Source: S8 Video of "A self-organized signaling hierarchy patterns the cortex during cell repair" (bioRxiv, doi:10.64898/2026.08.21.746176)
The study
The authors wound Xenopus laevis oocytes with a laser, film the cell cortex during repair, and test how the Rho GTPases Rho and Cdc42 and proteins linked to them are arranged around the wound. They measure the signals with their own software, which averages fluorescence at equal distances from a traced ring around the wound.

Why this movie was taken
It tests the part played by p190RhoGAP, a protein that inactivates Rho. The oocyte expresses untagged p190 R1278A, a dominant negative mutant that can bind active Rho but cannot inactivate it. A control oocyte is shown in a separate movie. Left: confocal view, average projection of six optical planes 1 µm apart; cyan, active Rho (dTom-rGBD probe); red, active Cdc42 (eGFP-wGBD probe). Right: spatially averaged, normalized intensity of both probes in the same cell against distance in µm from the wound center (0 on the x-axis). Frames are 10.3 s apart, clock printed from 0.0 to 144.2 s. The scale bar length is not stated for the movie (20 µm in the paper's figures).

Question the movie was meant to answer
Where are active Rho and active Cdc42 found around the wound over time, relative to each other and to the wound, when mutant p190RhoGAP is expressed?

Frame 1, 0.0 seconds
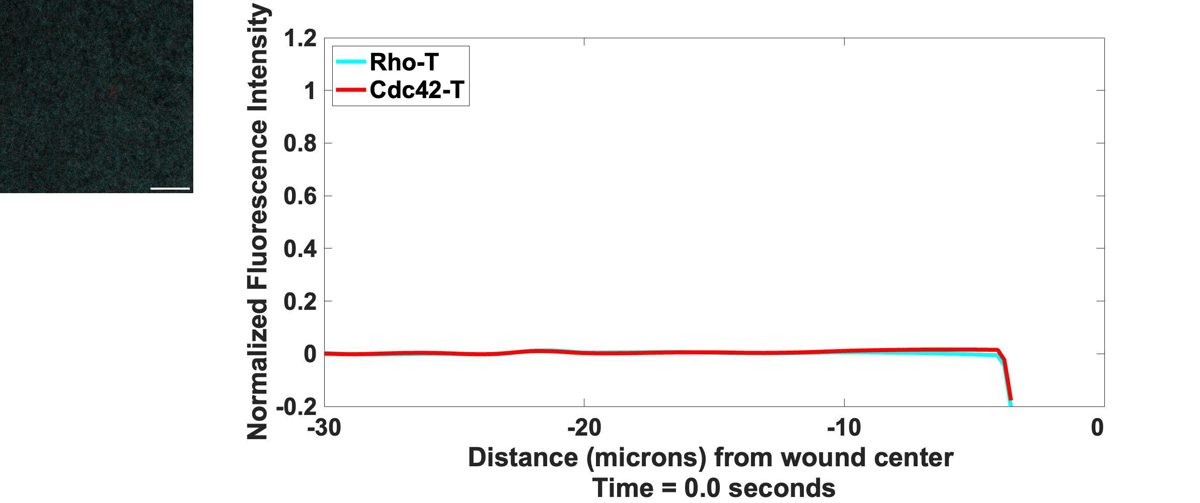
The Xenopus oocyte is a giant single cell whose plasma membrane rests on a cortex of actin filaments and myosin-2. In earlier work, puncturing it lets calcium in, vesicle fusion reseals the membrane, and Rho and Cdc42 are then activated around the wound in concentric zones, Rho inside and Cdc42 outside (reviewed in PMC6223217). Rho promotes myosin activity and contraction, Cdc42 promotes actin assembly, and the resulting actomyosin ring closes inward with the zones. Because GEFs keep switching the GTPases on and GAPs keep switching them off, the zones stay sharp only while turnover continues.

Here p190 R1278A can bind active Rho without speeding its GTP hydrolysis, and may also compete with the endogenous GAP. If p190 normally trims Rho activity, the Rho zone might broaden, strengthen or intrude on Cdc42's territory; that is a prediction, not yet an observation.

At 0.0 s the cortex is intact and at baseline. Both probes are dim and evenly spread, with no zone, and both profiles lie near zero from 30 to about 4 µm, where the measurement ends. A faint spot in the Cdc42-probe channel is not Cdc42 activation: a similar spot sits at nearly the same place in the field of the control oocyte, so it is probably an imaging feature.

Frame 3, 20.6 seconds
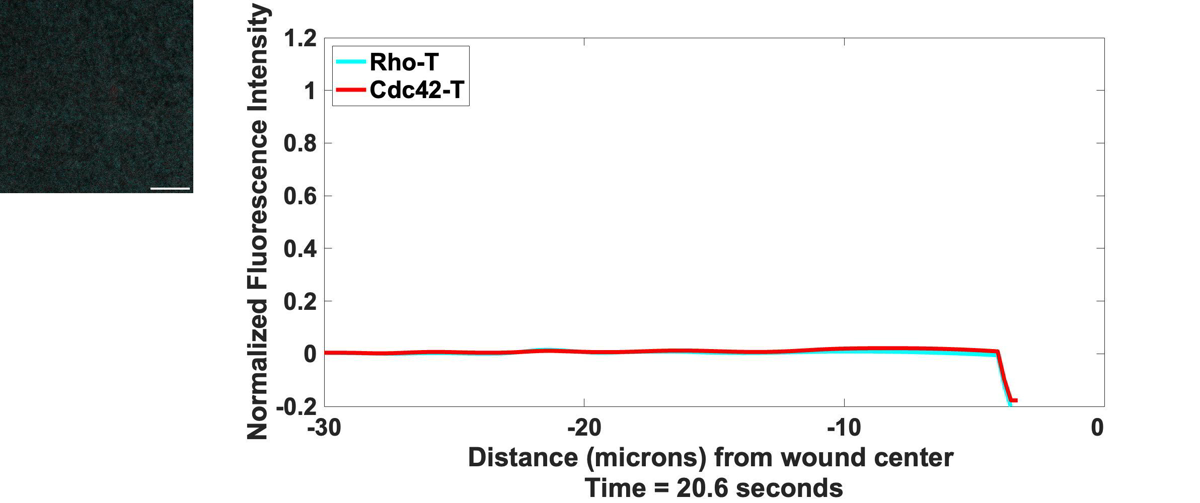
The oocyte cortex stays at rest through 20.6 s: neither GTPase has been switched on locally. Both probes remain dim and evenly spread, and both profiles stay near zero beyond about 4 µm. The Cdc42 profile sits roughly 0.02 above baseline within 10 µm of the center, unchanged since the start and equally present in the control oocyte, so it is not an early zone.

No part of the cortex is yet torn or displaced, so the laser has most likely not fired; a signaling lag after an invisible injury is less likely.

With p190 R1278A present, the cortex shows no spontaneous Rho patches or waves, so any effect of the mutant probably needs wound-induced Rho activation to become visible. A uniformly raised basal Rho level remains possible, because normalization could hide it.

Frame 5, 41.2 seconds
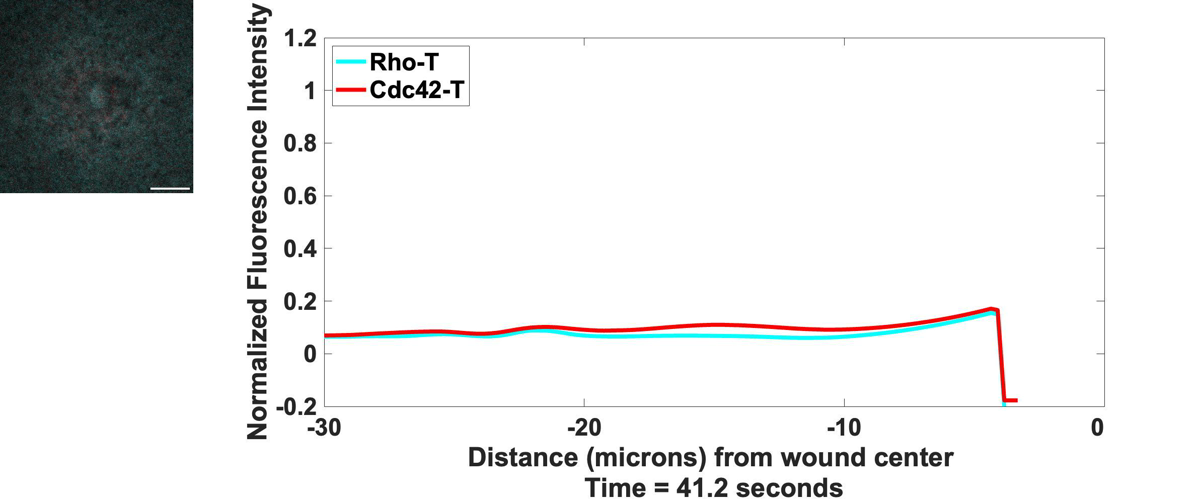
The oocyte has now been wounded and is starting to respond, but its GTPases have not yet sorted into zones. The cortex is first visibly disrupted at 30.9 s, so the injury falls between 20.6 and 30.9 s.

At 30.9 s the Cdc42 probe brightens inside the wound, and its profile reaches about 0.1 near 4 µm while Rho stays near 0.02. By 41.2 s both reach about 0.16 there. The control oocyte shows a central rise at least as large in both probes, so this is a general consequence of injury, probably damaged material or resealing membrane, and does not establish a Rho zone.

A patchy Cdc42-probe halo now surrounds the wound, with Cdc42 about 0.04 above Rho at 13 to 17 µm. It may be early, diffuse Cdc42 activation as calcium-triggered GEF activity begins. The shared rise to about 0.07 even at 30 µm also occurs in the control at the same time, so it reflects wounding rather than the mutant, though it could be optical as well as biochemical. No effect of p190 R1278A is apparent yet.

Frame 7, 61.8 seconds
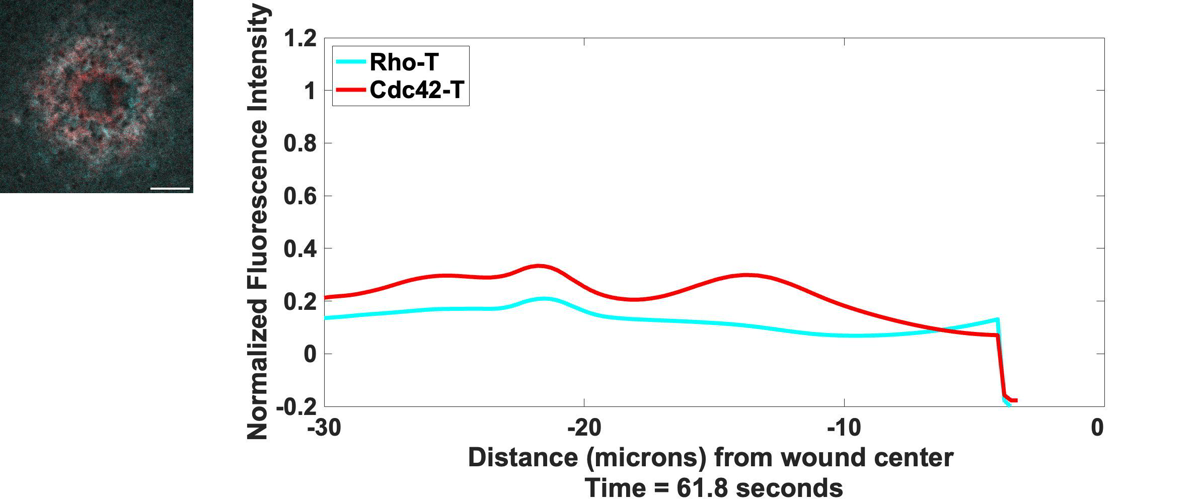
The oocyte is now switching on Cdc42 around the wound, about 30 to 40 s after injury, while Rho lags and has formed no inner zone. Active Cdc42 builds fastest 13 to 14 µm from the wound center, reaching about 0.2 by 51.5 s and 0.3 now. A second, broader Cdc42 band has caught up at 20 to 27 µm, peaking near 0.33. Rho rises mainly in that outer band, to about 0.2 near 22 µm, and stays near 0.07 at 9 µm.

The failure of Rho and Cdc42 to separate is already unlike the control oocyte, where at this time Cdc42 forms one band at 23 µm and Rho peaks at 20 µm, exceeding Cdc42 just inside it. Mutant p190 may be disturbing Rho's placement, perhaps also masking some active Rho from the probe, though this compares single cells with separately normalized signals.

The inner Cdc42 band is a weaker clue. It is only a faint shoulder near 0.1 in the control, but another oocyte in this study, followed with cortactin, shows a clear Cdc42 band inside its main ring. It may therefore be a variable feature of the wound interior rather than a product of the mutant. Cdc42 signal at 4 µm has fallen since 41.2 s, so the early central signal was not a growing Cdc42 zone.

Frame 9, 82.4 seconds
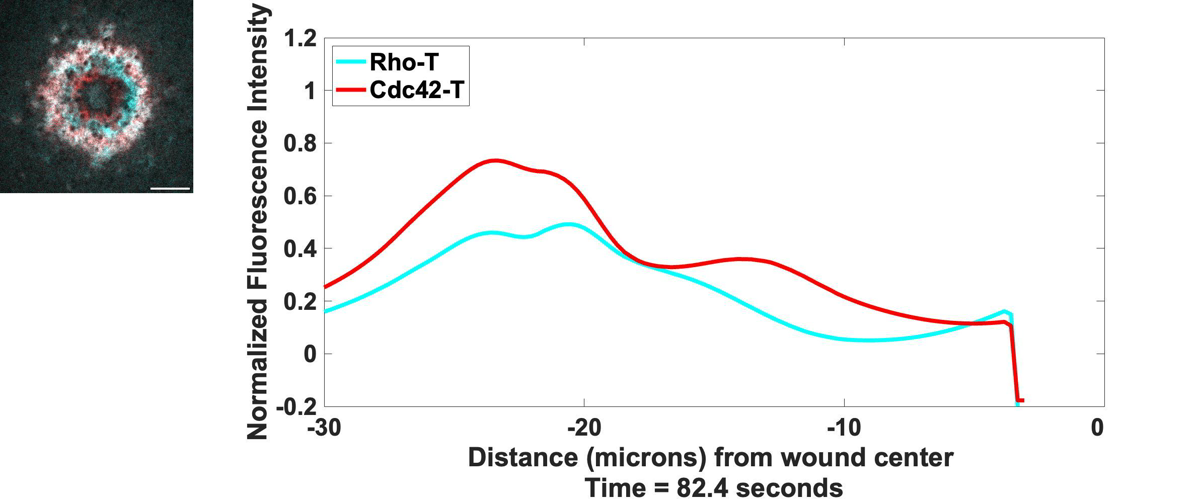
The oocyte is now rapidly concentrating both active GTPases in the outer band, with Rho only starting to extend toward its inner side. Cdc42 there climbs from about 0.33 to 0.47 to 0.73, peaking near 23 µm, while Rho rises from 0.2 to 0.5 with its highest point near 20 to 21 µm. Signal at 30 µm barely changes, so a focus shift is a poor explanation; the accelerating, local rise fits feedback-driven GTPase activation, perhaps helped by cortical flow.

Rho also spreads inward to 16 to 18 µm. On one side of the wound it is stronger at its inner edge and Cdc42 is weaker, which leaves a Rho-rich crescent; in the averaged profile Rho does not yet exceed Cdc42 anywhere. Inside it, the inner Cdc42 ring persists near 14 µm, gaining only to about 0.36 and not moving inward.

The Rho band is about 13 µm wide at half height and Rho stands at about 93% of its maximum where Cdc42 peaks. In the control oocyte at this time Rho is a 4 µm band at 18 µm, already moving inward, and is at about 42% under the Cdc42 peak at 21 µm. That difference is what impaired Rho inactivation would predict. An uneven ring does not account for it, because narrow sectors of the wound show the same broad Rho.

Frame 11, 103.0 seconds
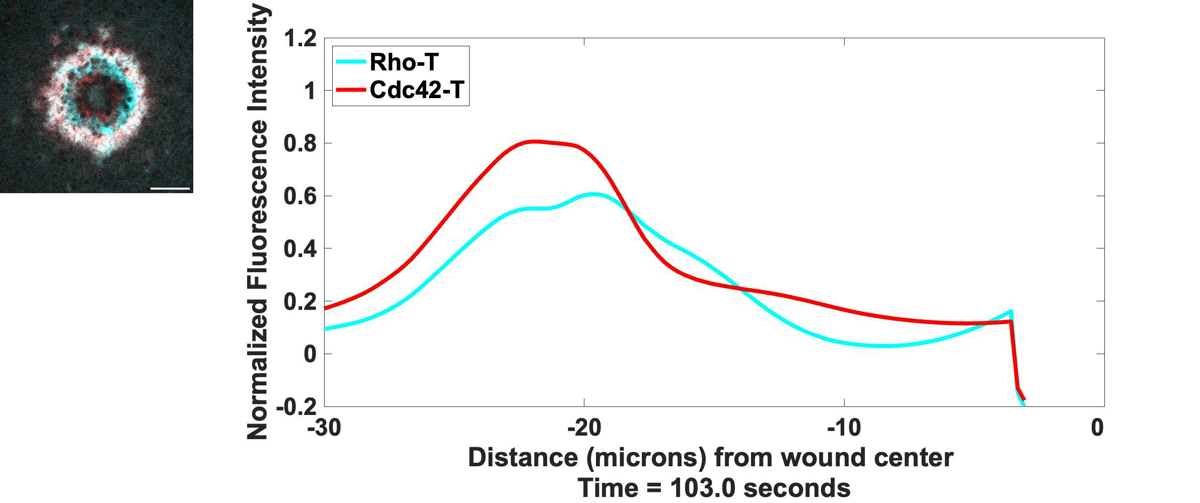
The oocyte is now tightening its outer GTPase band and extending Rho ahead of Cdc42 on the wound side, without pulling the two zones apart. Inner Cdc42 is fading: at 14 µm it falls from about 0.36 to 0.25, mostly by 92.7 s, leaving only patches around the wound. Rho first exceeds Cdc42 in the average at 92.7 s and now does so from about 14 to 18 µm around more of the wound, though still unevenly. In earlier work Abr inactivates Cdc42 in the wound interior while promoting Rho there (PMC6223217); that may contribute, but loss of patch membrane could also remove signal.

Cdc42 reaches 0.8 as a flat top from about 20.5 to 22.5 µm; Rho peaks at 19.6 µm and 0.6. Signal falls most on the outer flank, consistent with inactivation at the rear, cortical flow, or both.

The offset between the two bands, taken from their half-height limits, stays near 1.6 µm, and Rho remains above 90% of its maximum under the Cdc42 peak. In the control at 103.0 s the peaks are 3.2 µm apart, Rho is only 3.3 µm wide rather than 11, and it is at about 31% under the Cdc42 peak. Immaturity therefore explains the overlap poorly. In earlier work active Rho is lost preferentially at its trailing edge (PMC6910828), so failed inactivation there is the likelier cause.

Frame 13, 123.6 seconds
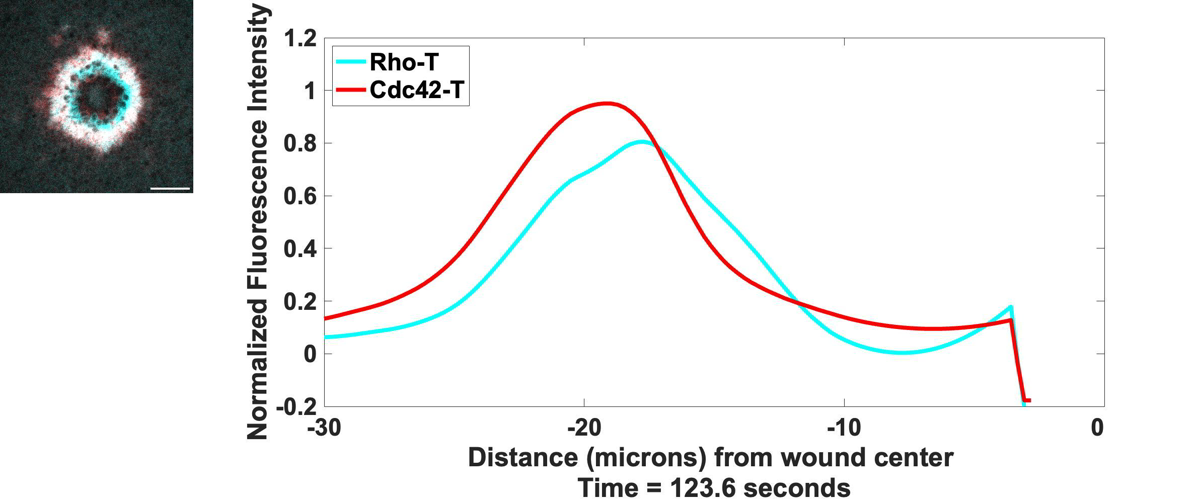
The oocyte is now moving both GTPase zones toward the wound as one closing ring while still activating them. Both flanks of the Cdc42 band shift inward by about 2 µm in 20 s, roughly 0.1 µm/s. Its peak reaches 0.95 near 19 µm, and Rho's reaches 0.8 near 17.8 µm. Activity falls beyond 24 µm as it rises at the front, so the zones are translocating rather than just spreading. Actomyosin contraction is probably dragging cortex inward, with new activation ahead and inactivation behind; these frames cannot divide the credit. In earlier work oocyte wounds could close by such a signal treadmill even with myosin inactivated (reviewed in PMC6223217).

Rho leads at 12 to 17 µm and now lines most of the wound, while the inner Cdc42 patches fade further. Mutant p190 therefore blocks neither zone formation nor early closure. The speed is close to the control's, but the ring is behind: the control's Rho peak is already at 13 µm, having moved inward since about 72 s, whereas here clear movement began only after about 93 s.

The zones travel without separating. Rho is near 90% of its maximum at the Cdc42 peak and the band offset is still about 1.6 µm, against about 30% and 3.5 µm in the control, which fits weak Rho inactivation sustaining the overlap.

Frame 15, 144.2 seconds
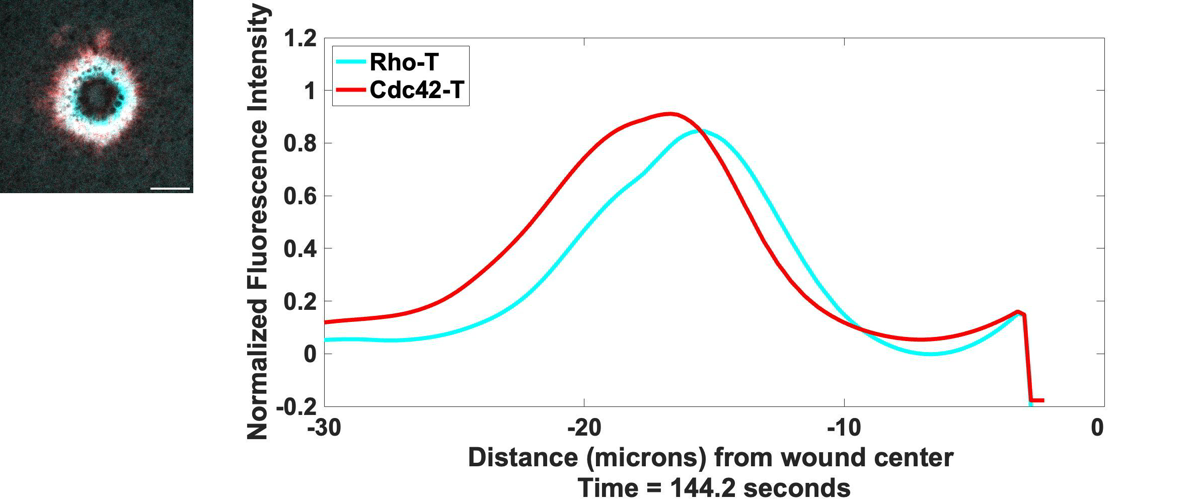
The oocyte is now mainly moving its GTPase zones rather than building them. Both peaks travel inward at about 0.11 to 0.12 µm/s, Rho to 15.5 µm and Cdc42 to 16.8 µm from the wound center, while Rho levels off near 0.85 and Cdc42 slips from 0.96 to 0.91. Activation and inactivation are probably near balance as contraction carries the cortex inward.

Rho's outer flank retreats about 2.4 µm, so Rho is still being lost at the rear despite p190 R1278A; residual p190, flow or other GAPs could account for this, and RhoGAPs 1 and 8 have been placed at the trailing edge of the Rho zone (PMC6910828). Cdc42's outer flank lags its inner flank, exposing a ragged, Cdc42-rich rim, perhaps cortex drawn into radial streaks. The inner Cdc42 patches have nearly gone.

Rho now lines the wound and Cdc42 extends farther out, but their peaks lie only about 1.2 µm apart, Rho is still about 8 µm wide, and it remains near 90% of its maximum at the Cdc42 peak. In the control at 144.2 s the peaks are about 3.2 µm apart with Rho at 12 µm and 57% under the Cdc42 peak, even as its zones decline. Polarity therefore survives in the mutant cell, but with overlap that is abnormal by comparison and consistent with impaired Rho inactivation by p190.

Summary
After puncture, an oocyte reseals its membrane and, in earlier work, calcium entry leads to local Rho and Cdc42 activation. Rho promotes myosin contraction and Cdc42 promotes actin assembly, while GEFs and GAPs keep both GTPases turning over. Here the cortex rested through 20.6 s and was visibly disrupted at 30.9 s. A weak Cdc42 halo appeared by 41.2 s. By 61.8 s Cdc42 had formed an inner band near 14 µm and a broader outer band shared with weaker Rho. Both outer bands strengthened by 82.4 s, when Rho also formed an uneven inner crescent. The inner Cdc42 band then faded, Rho first exceeded Cdc42 on the wound side at 92.7 s, and the outer zones then moved inward, reaching roughly 0.1 µm/s. At 144.2 s Rho peaked at 15.5 µm and Cdc42 at 16.8 µm. The cell thus built and moved both zones despite p190 R1278A, but never separated them. Its closing speed resembled the control's, but movement began about 20 s later. The wound was still open.

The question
With mutant p190 present, both GTPases end up in heavily overlapping rings around the wound, Rho only slightly inside Cdc42. From 82.4 s onward the two bands stay offset by about 1.6 µm, Rho is 8 to 13 µm wide, and it remains at about 90% of its maximum where Cdc42 peaks. In what appears to be the matching control, filmed on the same schedule, the peaks stay about 3 µm apart from 61.8 s; from 82.4 to 133.9 s Rho is only about 4 µm wide and at 30 to 40% under the Cdc42 peak. Narrow sectors of each wound show the same contrast, so averaging an uneven ring does not explain it. In a separate oocyte p190 itself gathers 0.5 to 1 µm inside the Cdc42 peak, near where the two zones should part. Together these support p190 as a GAP that keeps Rho out of the Cdc42 zone, but this is one cell per condition, the probes are separately normalized, and the mutant could also act by binding and shielding Rho.

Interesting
1. An inner Cdc42 band near 14 µm appears by 61.8 s and is mostly lost by 103 s as Rho extends inward. It is faint in the control but clear in an oocyte filmed with cortactin, so it is probably a variable feature of the wound interior, not an effect of the mutant. Rho-linked Cdc42 inactivation, perhaps through Abr, could remove it, or it could be patch membrane. The band is clear; its cause is uncertain. Deplete Abr and co-image a membrane marker.

2. Cortical patches outside the ring carry both probes at 82.4 s but mainly Cdc42 by 144.2 s: in two patches Rho signal falls by roughly 60 to 75% while Cdc42 falls by less than 30%. Rho may be inactivated there faster than Cdc42, implying Rho GAP activity that survives the mutant. I am sure of the change, less of the cause. Track patches in control and mutant cells, and after removing other Rho GAPs.

3. Round dark holes, roughly 2 µm wide, dot both probe zones from about 61.8 s and by 144.2 s lie mostly along the inner half of the ring. They may be vesicles or granules pressed against the cortex, or gaps in the membrane-bound probe. They are not evident in the control, but similar holes edge the Cdc42 ring of another oocyte that shows no Rho zone, so they need not depend on excess Rho. Their identity is a guess. Co-image membrane and granule markers, and inhibit myosin to test whether contraction gathers them.

